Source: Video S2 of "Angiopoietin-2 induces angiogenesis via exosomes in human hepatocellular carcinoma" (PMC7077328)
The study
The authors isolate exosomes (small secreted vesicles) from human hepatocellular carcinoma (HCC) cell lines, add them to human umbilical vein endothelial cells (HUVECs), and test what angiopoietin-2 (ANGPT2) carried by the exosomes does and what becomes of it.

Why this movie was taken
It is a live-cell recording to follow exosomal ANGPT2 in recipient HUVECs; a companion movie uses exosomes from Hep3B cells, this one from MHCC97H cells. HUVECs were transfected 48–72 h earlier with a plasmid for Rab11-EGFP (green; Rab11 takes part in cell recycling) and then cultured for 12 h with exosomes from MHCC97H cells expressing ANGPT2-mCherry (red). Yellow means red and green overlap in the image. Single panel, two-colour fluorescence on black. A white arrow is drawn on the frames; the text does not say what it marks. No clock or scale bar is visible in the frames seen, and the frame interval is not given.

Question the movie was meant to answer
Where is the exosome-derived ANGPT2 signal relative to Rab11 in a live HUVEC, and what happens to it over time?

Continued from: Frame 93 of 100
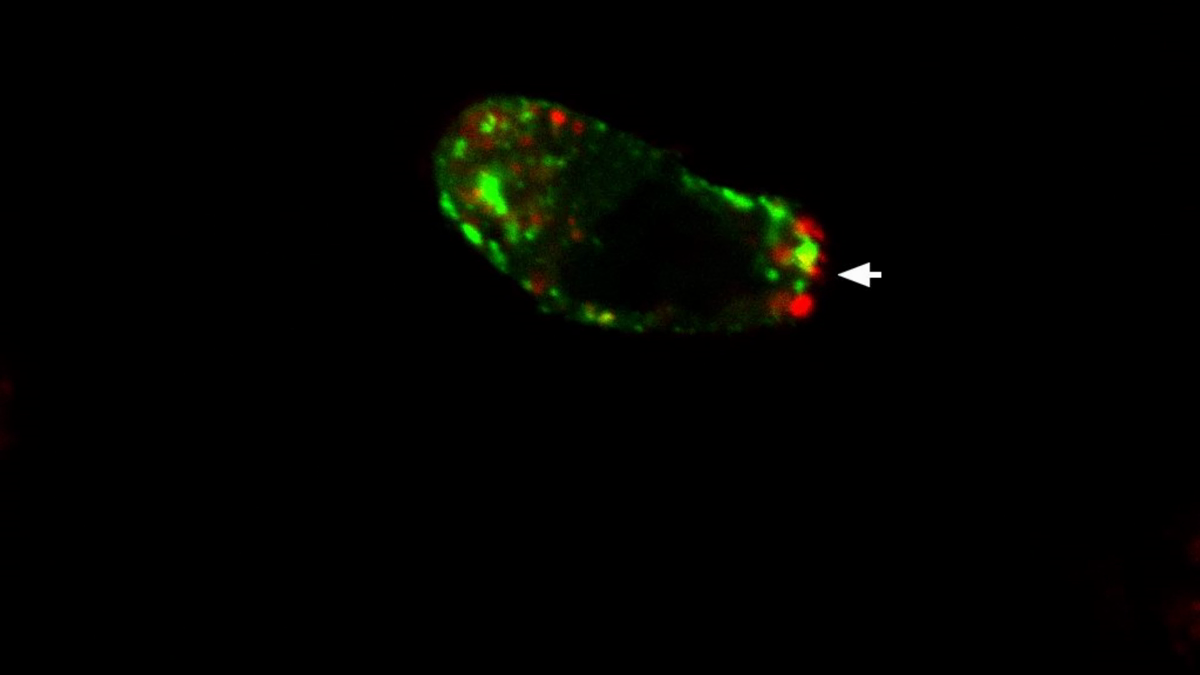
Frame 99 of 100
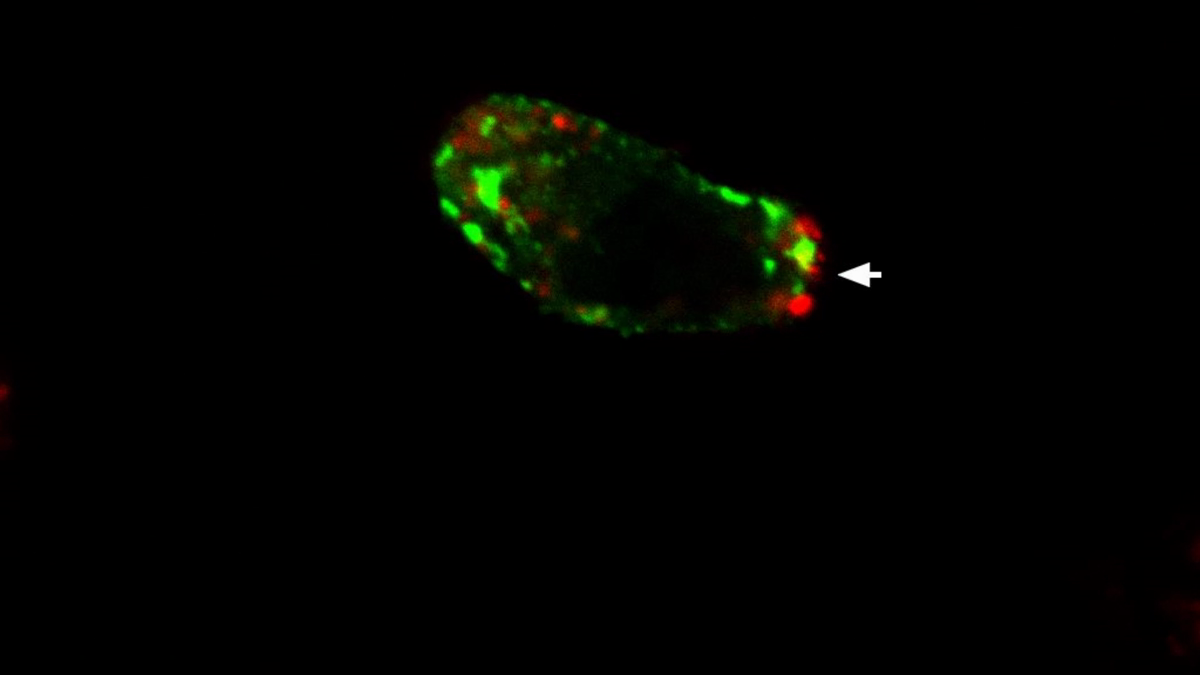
The arrowed ANGPT2-Rab11 association lasts to the end of the movie, while contacts elsewhere keep turning over. The shared spot stays at the tip and becomes slightly more compact, but the ANGPT2 body on its inner side loses its distinct outline at once, so it stood out only briefly. The large round ANGPT2 body stays put, still without obvious Rab11.

In the large cluster, an ANGPT2 vesicle becomes distinct against the inner end of the bright Rab11 body early on and stays there. The Rab11 body broadens into a wedge, and puncta beyond the vesicle give way to a fine, net-like strand. This is probably recycling membrane tubulating around cargo-laden endosomes. On the lower margin, the mixed structure changes from a bright spot to a dimmer, spread-out patch, through loosening contact or focus drift.

The movie therefore supports lasting overlap of some exosomal ANGPT2 with a Rab11 structure, compatible with recycling. Most cargo stays separate, and release is never seen.

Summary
The endothelial cell keeps tumour-derived ANGPT2 in many compartments, and its Rab11 membranes repeatedly meet some of them. No time interval is given, so times are frame numbers; the 100 frames hold 50 different images, each shown twice. At frame 1, ANGPT2 fills a large cluster at one end and bodies at the opposite tip, where a patch overlaps Rab11. This overlap lasts through frame 99, shrinking, lengthening and branching on the way. The round ANGPT2 body beside it barely moves.

Elsewhere, contacts are mostly brief. The large Rab11 body on the lower margin becomes a rod by frame 21, rounds up by frame 39 and is mostly gone by frame 65, through dispersal or focus drift. Rab11 beads and bands interchange along the upper margin, and Rab11 patches inside the cluster, present from frame 1, become diffuse and compact again, ending as one bright body by frame 99.

Recycling endosomes generally carry cargo to the surface, partly through tubules. The cell's ANGPT2 signal falls to about two fifths of its start, while Rab11 hardly changes. The cluster, the round body without Rab11 and the shared tip spot all fall by similar amounts, though clipping makes the brightest parts approximate. Bleaching explains this more simply than loss through Rab11. The neighbour dims too but drifts toward the field edge, so it is a poor control.

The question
The movie answers this partly. It clearly shows that some exosomal ANGPT2 signal lies with Rab11: the arrowed overlap is present in frames 1, 21, 53, 79 and 99. Shorter contacts appear elsewhere, including the mixed punctum near the round body at frame 53 and the lower-margin patch at frame 99. Most ANGPT2 stays beside Rab11 or separate from it.

What happens to the cargo is not settled. No vesicle can be followed through a Rab11 compartment and out of the cell, and the share of tip ANGPT2 beyond the Rab11-marked edge stays near one third. A faint ANGPT2 punctum just outside the upper margin is there from the start and only dims. Another, fainter still, can be made out beyond the cluster end from about frame 66, but nothing shows that it came from this cell. Lasting overlap is compatible with recycling, but also with organelles pressed together or stacked in depth. Fading alone cannot show release or degradation.

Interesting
First, much of the tip ANGPT2 lies outside the Rab11-marked margin (frames 1–99). Without a membrane marker it could be internal, surface-bound exosomes or released material. Because the arrangement is already there at frame 1, this movie does not show how it arose. I am confident of the arrangement, not its meaning. A membrane dye, z-stacks and surface quenching of a pH-sensitive tag would test this.

Second, the round tip body remains without obvious Rab11 while its neighbour keeps overlap, yet both dim alike. The cell may hold ANGPT2 in distinct recycling and storage or degradative compartments, or the round body may not be internal at all. I am moderately sure they differ; LAMP1 and acidity probes would identify them.

Third, inside the shared spot, ANGPT2 becomes concentrated toward the round body while the half toward the upper margin becomes mostly Rab11 (frames 81–95). Cargo could be sorted within one recycling compartment, but bleaching or two stacked organelles could look the same; I have low confidence. Volumetric imaging with a bleach-corrected or photoswitchable ANGPT2 tag would separate these.

